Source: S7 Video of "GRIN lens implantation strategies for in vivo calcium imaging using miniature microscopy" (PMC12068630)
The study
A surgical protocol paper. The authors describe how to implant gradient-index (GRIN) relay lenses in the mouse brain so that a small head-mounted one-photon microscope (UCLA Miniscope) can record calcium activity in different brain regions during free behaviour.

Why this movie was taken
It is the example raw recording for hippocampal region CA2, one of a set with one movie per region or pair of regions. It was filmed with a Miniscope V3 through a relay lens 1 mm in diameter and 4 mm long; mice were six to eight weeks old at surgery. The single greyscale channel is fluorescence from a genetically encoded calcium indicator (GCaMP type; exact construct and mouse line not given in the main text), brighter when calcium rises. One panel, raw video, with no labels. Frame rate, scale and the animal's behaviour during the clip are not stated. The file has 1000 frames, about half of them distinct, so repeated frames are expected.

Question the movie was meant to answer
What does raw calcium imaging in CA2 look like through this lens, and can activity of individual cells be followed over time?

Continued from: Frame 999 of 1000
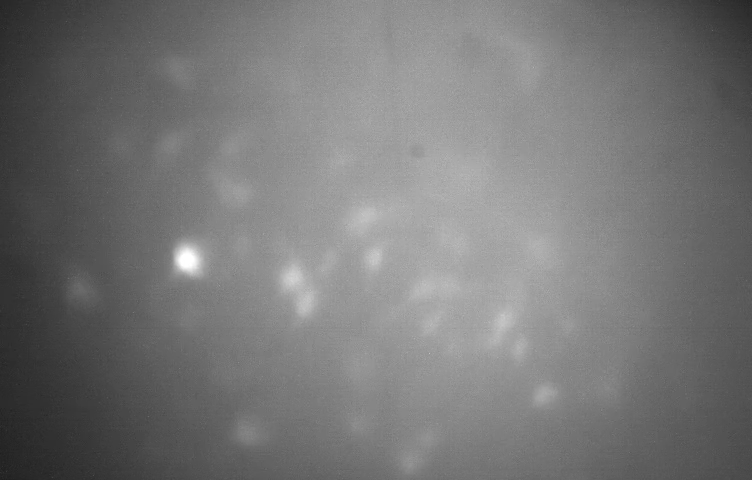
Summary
CA2 neurons fire sparsely here, and GCaMP reports each spike burst as a calcium rise followed by slower clearance. The frame rate is unknown, so times are frame numbers. By frame 19 the lower cell of the touching pair surges as its upper partner fades, while a spindle-shaped neuron and the outermost neuron also climb. They still hold bright cores at 75 and are much dimmer by 211. Activity passes to a far-side neuron by 113, then around 165–180 to a loose group that includes a lower-edge cell and a brief third soma beside the pair. A small neuron saturates the camera by 337, slowly clears, and surges again by 715. Broad and teardrop-shaped neurons fire around 715–845. The isolated neuron begins a strong climb near 855, peaks around 910, and is fading but still bright at 999. Many bodies stay nearly steady during these events, so they are cell-specific. The tissue also moves back and forth by up to about two-fifths of a soma, probably with head movement, breathing or pulse, and the diffuse glow changes with it.

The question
The movie answers the first part clearly: raw CA2 signal is a few bright somata, blurred bodies and occasional processes within a diffuse glow. It answers the second part well for a number of cells. The small neuron fires from about 299 and 689, beside an elongated neighbour that does not follow. The far-side neuron fires from about 101, 307 and 657, and the soma beyond the small neuron from about 137, 175, 491, 829 and 965. One lower-edge cell, the outermost neuron and the pair's upper soma each have two episodes. Repeated rises of the small, far-side, lower-edge and beyond-the-small-neuron cells return to within about a quarter of a soma of the same place. However, saturation hides peak size, out-of-focus cells overlap, and movement throughout requires motion correction. Raw video cannot confirm that these cells belong to CA2, show spike numbers, or link activity to behaviour.

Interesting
1. *Transient duration varies widely.* The third soma loses half its rise in about 19 frames, while the large cell of the pair and the spindle-shaped neuron need about 50–60 even after leaving saturation. Sustained firing or a heavier calcium load is probable, but calcium buffering or indicator level could differ. Confidence is moderate; combining imaging with cell-attached recording would test it.

2. *Some separate cells rise nearly together.* Groups do so near 165–177 and 747–753, and pairs near 430 and 855. Shared input or a population event, such as a sharp-wave ripple, could do this. After frame 40, onsets in different cells fall within 4 frames of each other somewhat more often than in time-shifted traces (13 pairs against about 8), but the excess is not clear at 8 frames. Confidence is low; longer recordings with field potentials would test it.

3. *Processes run in similar directions and lose calcium faster than their somata.* In seven cells the processes leave within about 30 degrees of one another. In four cells whose decay could be compared, the process lost half its rise in about half to two-thirds of the soma's time, after both were scaled to their starting rise, so fading into background is not the only explanation. They are probably pyramidal dendrites invaded by back-propagating spikes, with fast clearance in thin branches. Confidence is moderate. Two-photon imaging and reconstruction of the same cells, with CA2 markers such as RGS14, would test it.

